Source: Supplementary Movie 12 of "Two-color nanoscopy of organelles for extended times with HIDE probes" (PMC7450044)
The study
The authors develop small-molecule, lipid-based dye pairs (HIDE probes) that label organelle membranes in living cells without transfection, and use them to film two organelles at once by STED microscopy in cell lines and primary cells.

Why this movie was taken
It is an additional example of two-colour imaging in human umbilical vein endothelial cells (HUVECs), looking at filopodia and endoplasmic reticulum (ER) of adjacent cells. Red is the plasma membrane (DiI-N3 + SiR-DBCO); green is the ER (Cer-TCO + Yale595-Tz). No drug or genetic treatment is described. It is a single merged panel, live at 37 °C; the methods describe spectral unmixing and slight blurring. Frames are 2 s apart; the printed clock (min:s) runs from 00:00 to 01:30. Scale bar 1 µm. Two white arrows were added by the authors and sit at the same image positions in the first and last frames; their exact targets are not stated.

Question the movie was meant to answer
Where do the filopodia and the ER of neighbouring cells lie relative to each other, and does this change over time?

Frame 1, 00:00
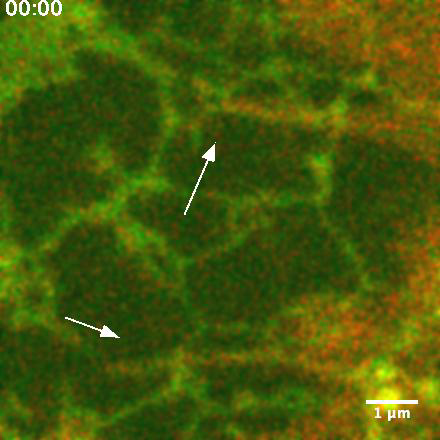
Two neighbouring endothelial cells probably meet here, one reaching toward the other with filopodia over a region filled by the neighbour's peripheral ER. Filopodia are thin plasma-membrane fingers supported by bundled actin; they extend, retract and sweep sideways, and endothelial cells use them to explore neighbours and build contacts. Peripheral ER is a membrane network shaped by reticulon-family proteins and fused at junctions by atlastins, with tubules that slide, grow along microtubules and refuse within seconds. Ninety seconds at 2 s intervals should therefore reveal whether the two structures keep their relative positions or move independently.

At the start, the ER forms an open polygonal net of tubules joined at three-way junctions, with meshes roughly 1–3 µm wide and a denser ER region at one edge. On the opposite side, DiI marks a membrane-rich cell margin with a blunt lobe. From this side, two slender processes, probably filopodia, run several micrometres across the net, near the two arrows, and each overlaps ER tubules or junctions along its course. Because the dyes label every cell, ownership of each structure is inferred, and overlap in one optical section cannot establish contact. The strong double-labelled spots near the margin may be crowded membranes or endocytic vesicles.

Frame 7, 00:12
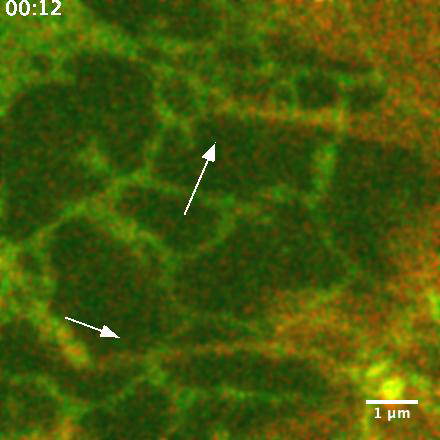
The ER remodels much faster than the filopodia move. Over 12 s both membrane processes keep much the same reach, with the lower one bowing sideways only about 0.2 µm, as expected of fingers stiffened by actin bundles. Around them ER tubules bend and slide: the small central mesh becomes a rounder closed loop, and the ER junction on the lower process slides roughly half a micrometre along it toward the tip without losing its overlap. The ER crossing near the base of the upper process stays put, so both overlaps persist, one fixed and one sliding.

The fastest event is a thick, double-labelled body that leaves the dense ER region from about 00:08, advances about 0.8 µm in 2 s, then stops close to the lower process's tip by 00:10–00:12. That burst and pause suggest microtubule-motor transport. It carries more DiI relative to its ER signal than the thick ER junctions nearby, which fits an elongated endosome or a mitochondrion picking up dye, or a membrane process with ER inside, better than a plainly thickened ER tubule. Proximity to the tip does not show contact.

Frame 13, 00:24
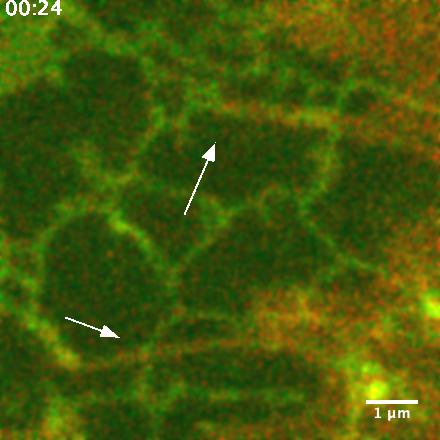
The ER keeps rearranging its mesh edges while both membrane processes hold their reach, so the positions of the two structures change mostly because the ER moves. The lower process straightens slightly without obvious extension or retraction. The rounded central ER loop becomes angular as its margin-facing edge pulls into a straight tubule, probably through tension between its junctions; tension-driven junction sliding is a known source of ER rearrangement (PMC11494354). Toward the margin, an ER tubule and its three-way junction swing sideways, and the branch running to the margin becomes clearer than the one to the lobe. Below the lower process, a diagonal tubule is lost by about 00:16 and a steeper one takes its place; sliding, fusion or exit from the focal plane could each explain this. The crossing point itself is not lost: ER stays on the process within about 0.2 µm, with a tubule rising from it to the central net.

The ER crossing at the upper process's base persists too. The double-labelled body stays within a few tenths of a micrometre of the lower tip, ending its burst of movement. It looks continuous with a strand from the dense ER, but it remains richer in DiI than ER junctions of similar brightness, so it is probably not simply a thickened ER tubule. Tethering is possible but unproven.

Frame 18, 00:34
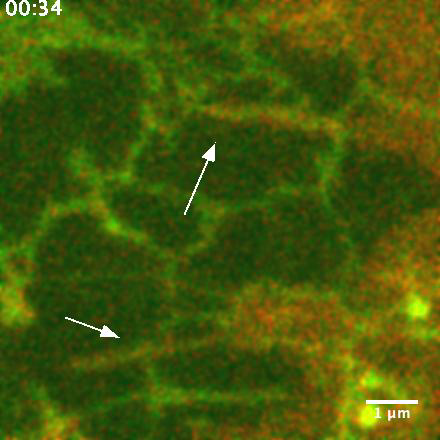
The double-labelled body now pulls away from the lower process, ending their close association. It stays near the tip until 00:30, withdraws about 0.3 µm by 00:32, then about 1 µm more by 00:34, back toward the dense ER it came from, and ends as a shorter, blunter mass. The process neither follows nor visibly bends, which argues against a strong tether, though a weak one could have released. Fast withdrawal with shortening fits a dynein-driven organelle or a retracting membrane process; its high DiI content makes a bare ER tubule less likely.

The membrane lobe advances about 0.6 µm in these 10 s, gaining on the ER net beside it. The ER network also keeps tightening: a kinked tubule in the middle of the net straightens, and its junction nearest the margin slides about half a micrometre toward the upper process. The branch from there to the margin tilts and dims at 00:34 but remains traceable. The ER crossings at the upper process's base and on the lower process both persist, while tubules around them keep turning over.

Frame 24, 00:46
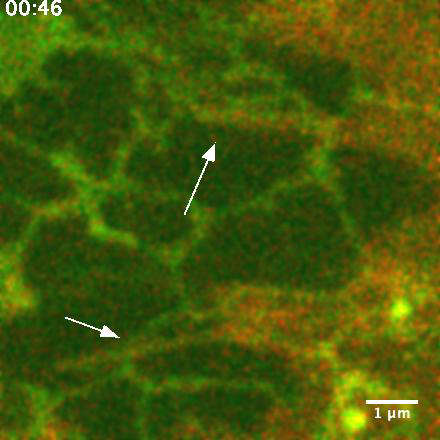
The ER keeps its hold across the lower membrane process while the process itself holds its shape. The crossing near its arrow, present since the start, stays continuous through 00:46 as the three-way junction just below moves closer to the process, and a tubule still rises from it toward the central net. No bending or recoil shows physical attachment, but an overlap that outlasts most neighbouring tubules is a stable feature of this site. The roughly 0.3–0.4 µm displacement of the tip is shared by the membrane lobe and bright spots, so it is probably drift or whole-margin movement rather than extension.

Elsewhere, a blunt ER stub joins a strand from beyond the field by 00:42, closing a new mesh; tubule growth and fusion, or movement into focus, could explain this. The margin branch is bright again at 00:36 along nearly its old path, so its dimming at 00:34 was brief and no tubule was lost.

A very bright, double-labelled body appears near the lower tip at 00:40 and has left by 00:44, perhaps a mobile vesicle or extracellular dye-rich particle. The ER crossing at the upper process's base persists.

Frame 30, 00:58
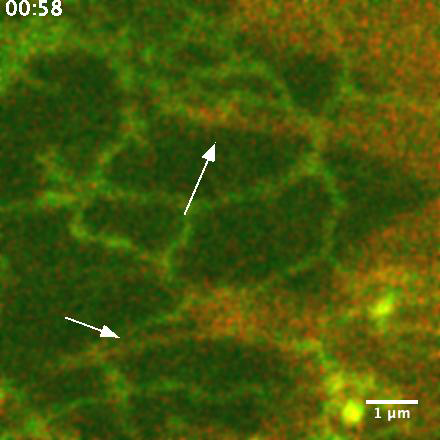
The ER keeps reshaping around a nearly stationary lower process, and its crossing on that process slides along it. By 00:48 a short tubule links the crossing with the ER junction just beneath, and the site moves about 0.6 µm toward the tip by 00:58, mostly after 00:52, while the tip itself hardly moves. Persistence with sliding fits a loose or mobile attachment, though chance alignment remains possible.

The double-labelled body makes another excursion, advancing about half a micrometre by 00:48, lingering, then withdrawing at 00:56 and leaving the field by 00:58. The ER strand beside it disappears by 00:50 while the body persists, which again points to a separate, probably motor-driven structure. The very bright particle also touches the edge of the field again between 00:48 and 00:54.

Near the margin, the ER branch bows into a rounded mesh edge, and by 00:54–00:58 it curves toward the membrane lobe, probably by sliding its junction. On the other side, the advancing lobe reaches the tubule descending from the central three-way junction, which meets its edge at 00:52 and 00:56. The ER crossing at the upper process's base persists.

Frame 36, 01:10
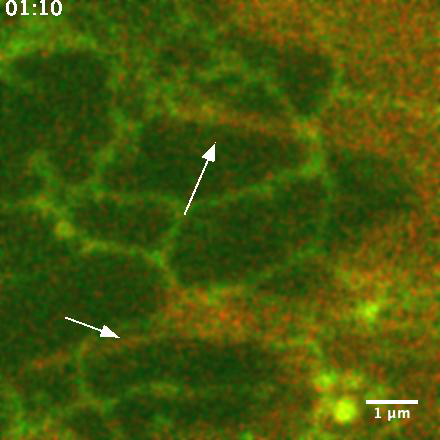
The membrane lobe pushes up to the ER net while both processes hold their shape. Its front advances about 0.5 µm from 00:58 to 01:10, against about 0.2 µm for the bright margin spots and less for the central ER junction. The tubule descending from that junction, which already met the lobe intermittently, is now clearly seen running to its edge, where an ER strand closes a large rounded mesh still in place at 01:10. The clearer connection therefore owes at least as much to the lobe arriving as to new ER fusion. On the margin side, the bowed mesh edge straightens and dims, probably as tension between its junctions shortens it.

The ER crossing on the lower process survives, now 70 s old, but changes form. Its diagonal arm beside the process fades by 01:00–01:02, leaving a steeper branch that reaches the process from one side and then slides about 0.4 µm tipward, roughly with the tip. Persistence with co-movement fits a loose or moving attachment, without proving it.

The upper process's base keeps its ER crossing, but the ER signal lying along that process weakens by about a quarter after 00:58 while its DiI is unchanged, so an ER strand there is probably retracting or leaving focus. The double-labelled body does not clearly return.

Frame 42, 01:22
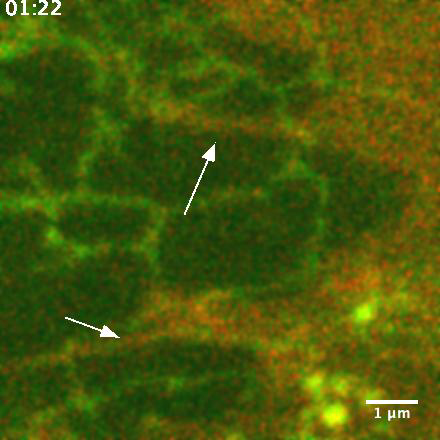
The ER keeps redrawing its meshes while both membrane processes remain extended. The large mesh beside the lobe is the main change: between 01:12 and 01:18 its oblique lower edge slides toward the membrane margin and becomes hard to separate from it. The mesh's margin-side tubule, curved and faint at 01:10, becomes a clearer, nearly straight strand by 01:20. Junction sliding under membrane tension would explain both changes, although part of the edge may have left focus. The small mesh farther from the lobe squares up in the same period, its upper edge straightening and brightening.

The ER branch meeting the lower process stays traceable through 01:22. It moves only about 0.2 µm, matching the advance of the lobe front, so its sliding has slowed. ER has now stayed on this part of the process for over 80 s, while tubules on either side were lost or replaced; that is compatible with attachment without proving it. At the upper process's base the crossing persists, but the ER strand leaving it dims by 01:22, and the ER signal along the process stays weak.

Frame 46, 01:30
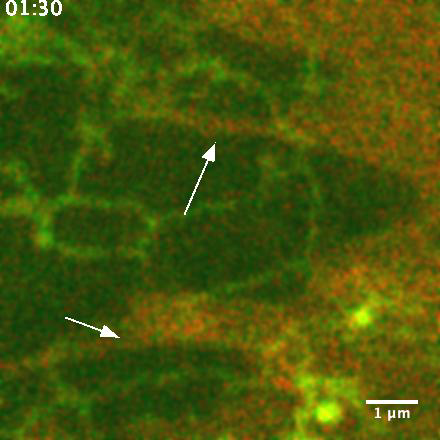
The ER ends the movie still remaking its meshes around two processes that remain extended. The upper edge of the large mesh is pulled by 01:24–01:26 into a fairly straight strand running from the small mesh toward the upper process. The strand then breaks up, leaving a short stub by 01:30, so the tubule has either retracted or left focus. The link from the small mesh to the membrane lobe also fades by 01:28. Meanwhile the oblique lower edge reappears clear of the margin, so its earlier merging was probably a brief approach or focus change rather than a lasting junction slide.

The ER branch meeting the lower process remains, dimmer at the very end, and moves about 0.3 µm tipward. The tip of that process has by now reached the edge of the field, so any further extension cannot be judged. The crossing at the upper process's base also survives, but ER signal along the rest of that process is about half its starting level although its DiI has dropped only slightly; the ER strand that lay along it has probably gone, leaving the membrane process behind. Some overlaps are thus long-lived while nearby tubules turn over within seconds, but neither attachment nor which cell owns each structure is established.

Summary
Endothelial cells explore their neighbours with actin-supported membrane processes, while microtubules, tension and membrane fusion continually reshape their peripheral ER. Here two DiI-labelled processes, probably filopodia, cross an ER net that changes within seconds. One tubule is lost by 00:16, a stub closes a mesh by 00:42, a strand encloses a large mesh beside the membrane lobe at 01:00–01:10, and that mesh's upper edge breaks by 01:30. A double-labelled body surges toward the lower process around 00:10, withdraws at 00:32–00:34 and returns around 00:48.

Slow movements add up over the full span. ER landmarks and bright margin spots shift about 0.6–1.7 µm the same way, through drift or cell movement. The lobe's front travels about 2.8 µm, so it advances roughly 1–2 µm relative to the ER net. The lower tip moves forward at least 2 µm before reaching the edge of the field, possibly including some extension. The link to the lobe at 01:10 therefore partly reflects the lobe reaching the ER.

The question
The processes and ER overlap in this optical section, and their arrangement changes in part. ER tubules rearrange within seconds and the lobe gains on the net over the whole movie, yet two overlaps persist: the ER crossing at the upper process's base, and one on the lower process that can be followed without a lasting break from 00:00 to 01:30. The latter is not fixed in space; it travels about 2.5 µm in the direction the process advances, farther than the net, and loses its diagonal arm around 01:00. In contrast, the ER strand lying along the upper process weakens by about half after 00:58. The movie answers partly. It shows persistent overlap, which the authors describe as interaction between one cell's filopodia and another cell's ER, but not contact, depth order or ownership, because both dyes label every cell.

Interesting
First, the lower ER crossing stays about 0.8–1.7 µm behind the process's tip while neighbouring tubules turn over. The ER may be attached to a process of its own cell, or indirectly coupled across a cell junction; shared flow or chance remains possible. I am confident of the persistence, and have low to moderate confidence in attachment. Single-cell ER labelling, volumetric imaging and ER–plasma membrane tether or VE-cadherin markers could distinguish these.

Second, the lobe advances at roughly 0.8–1.4 µm/min relative to the ER, ending beside the net. It could be a lamellipodium or ruffle sliding over the neighbour. I am fairly confident of the movement, but not its cause. Mosaic labelling, actin imaging and Arp2/3 inhibition would test this.

Third, the double-labelled body makes repeated excursions near the lower tip, suggesting motor-driven transport. It is richer in DiI relative to ER dye than thick ER junctions, which argues against a simple ER tubule; an endosome, a mitochondrion or a membrane process containing ER remains possible. Mitochondrial and endosomal markers with nocodazole would test this.

